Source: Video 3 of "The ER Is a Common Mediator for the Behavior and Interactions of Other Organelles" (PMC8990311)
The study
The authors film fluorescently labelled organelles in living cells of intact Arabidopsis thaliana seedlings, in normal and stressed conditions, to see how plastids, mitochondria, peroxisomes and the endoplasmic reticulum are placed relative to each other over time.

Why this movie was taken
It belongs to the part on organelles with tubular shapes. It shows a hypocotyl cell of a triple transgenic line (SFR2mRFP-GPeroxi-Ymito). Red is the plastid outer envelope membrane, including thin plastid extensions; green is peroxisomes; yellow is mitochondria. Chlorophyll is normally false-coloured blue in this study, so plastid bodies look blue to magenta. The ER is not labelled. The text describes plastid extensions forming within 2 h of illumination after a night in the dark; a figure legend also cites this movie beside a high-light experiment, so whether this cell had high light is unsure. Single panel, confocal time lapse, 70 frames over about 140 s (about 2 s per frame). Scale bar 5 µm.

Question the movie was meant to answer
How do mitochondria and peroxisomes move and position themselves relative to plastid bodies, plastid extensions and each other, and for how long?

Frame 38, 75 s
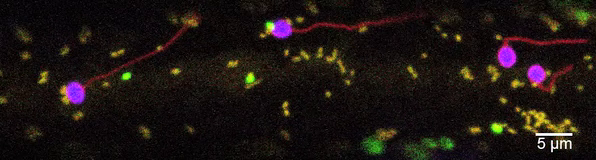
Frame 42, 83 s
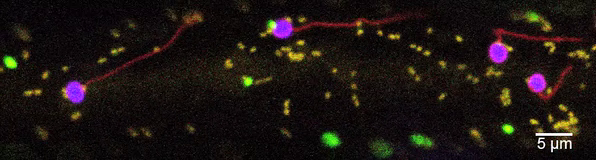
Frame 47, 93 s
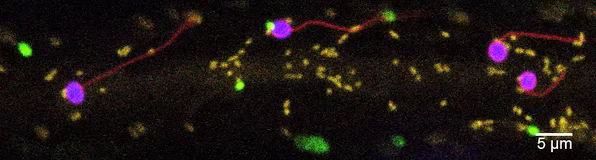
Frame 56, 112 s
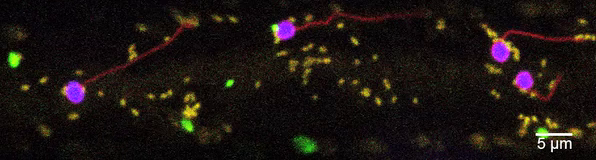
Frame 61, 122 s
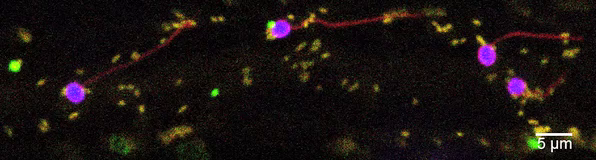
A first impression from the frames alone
A sharp V in the stromule implies a third holding point at the elbow. Frames show: from about 63-75 s this stromule forms two fairly straight arms meeting at a sharp elbow; it relaxes to a curve near 93-95 s, re-forms the V by 99-103 s, and has a sharp elbow again from 132 s. Mechanical reasoning: a taut tubule held only at its tip and at the plastid body should straighten between them. Straight arms meeting at an angle suggest a sideways hold or pull at the vertex. The notes explain the V by a held tip and a pulled body, which is not enough. Inference: an actin, microtubule or ER attachment at the vertex that can release and re-form. Mitochondria sit in or at the elbow at several times (75-87 s, 99-103 s), so the hold may share a structure that gathers them. A permanently bent or slack tubule is the alternative.

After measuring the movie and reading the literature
A plastid tube bends into a V
In one plant cell, a thin tube from a plastid changed within about four seconds from a smooth curve to a sharp V while the plastid hardly moved, which suggests a brief sideways hold or pull of a kind already described for these tubes.

What holds this tube cannot be tested here: actin, microtubules and ER are unlabelled, one optical plane was taken, and nothing was cut.

The shape change itself is real. The lower plastid's stromule is bent early, smooth at frames 47-49, a V with nearly straight arms at 51-56, more open near 61, and sharper again near 66-67. Two tracings agree that the arm angle falls by about 30-40° between the smooth and V phases.

The reason given for it holds in one of three V episodes. In frames 36-43 the bend lies near the plastid and moves with it (scatter 0.31 µm relative to the body, 0.55 µm in the field), so a tube leaving the body in a set direction is enough. This meets one of the first reader's own refutation tests. The third episode is undecided. Frames 50-60 differ: scatter is 0.73 µm relative to the body and 0.39 µm in the field, though 0.41 µm relative to the tip, so a hold in the field is not separated from one tied to the tip. Between frames 49 and 51 the vertex moves 1.0 µm, the body 0.19 µm and the tip 0.42 µm, without measurable change in contour. One result weakens this: the chord from body contact to tip shortens by 0.63 µm, so slack explains part of the bowing. Slack alone should bow smoothly; two straight arms favour a point force. I put a lateral hold or pull at about 0.65, from one event.

The upper plastid gives a cleaner case: in frames 58-70 the body moves up to 3.4 µm while the elbow of its stromule scatters by 0.41 µm. The other two stromules were not measured. In Movie 1 one stromule becomes angular and branches (by eye); sampled frames of Movies 5 and 8 show no clear V.

A mitochondrion reaches the vertex as it sharpens and one leaves beyond it. This is one event, the V outlasts it, and mitochondria are as common on the proximal arm. A push is possible, not shown.

The paper uses this movie only for proximity and dwell time, although it shows an extension ringed by ER. Kumar et al. already show stromules kinking at actin anchors and microtubule junctions, and later work links local ER contacts to stromule shape.

My verdict: a real elbow, with a sideways hold likely in one episode of one stromule, and an ordinary case of known anchoring.

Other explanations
1. Base hook: the tube leaves the body at a set direction. For frames 36-43: about 0.7, since the bend is 0.8-2.2 µm along the tube and moves with the body. For 50-56: about 0.1.
2. Slack or end-shortening: contour is 1.2-1.4 times chord and the chord shortens 0.63 µm at frames 49-51. Against: two straight arms rather than a bow. About 0.2 for 50-56. A permanent kink: below 0.1, as the bend opens, closes and shifts along the tube.
3. Mitochondrial push: one arrives as the V sharpens and moves on in line. Against: one event, crowded field, V outlasts it by three or more frames, no enrichment at the vertex. About 0.15 as direct cause; this is one form of lateral force, not additional to it.
4. Out-of-plane looping: single plane; contour unchanged at 49-51 argues against it there, the later contour rise does not exclude it. About 0.05.
5. Tracing artefact: two tracers and jitter agree for 47-56. Below 0.03.

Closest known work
Nearest: PMC5815851 (Kumar et al. 2018, opened). Same: stromules touch actin at restricted foci often at a kink; one became kinked near its midpoint over an actin filament and retracted to it; kinked or branched stromules at junctions of two microtubules; EM of actin at a kink apex. Differs: N. benthamiana leaf epidermis with labelled cytoskeleton, time lapse every 18 s. Left as new: only one Arabidopsis hypocotyl example at about 2 s per frame, with a mitochondrion arriving as the V sharpens.
PMC10726010 (opened): ER contact puncta not always at the stromule tip; variable shapes may come from a small region being affected by ER behaviour. Differs: ER contacts labelled.
PMC13680970 (opened by keyword only; abstract): indirect effects of organelle movement; no stromule passage found.
PMC3091094 (Schattat 2011) could not be opened. Gunning 2005 (stromule tensioning, anchoring, branching) seen only as a reference.

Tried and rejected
Automatic tip finding ran onto mitochondria and was replaced by hand-marked tips. Frames 44-46 dropped for vertex position. Mitochondrial enrichment at the vertex: not above the proximal arm, so the idea of a shared mitochondria-gathering hold is not supported. A single rigid kink: not supported by changing arm lengths and angle. Upper-stromule vertex fits before frame 40 jump along a nearly straight tube and were not used. Not done: tracing of the left and middle stromules, measurement of Movie 1 (by eye only), any test of what holds the tube.

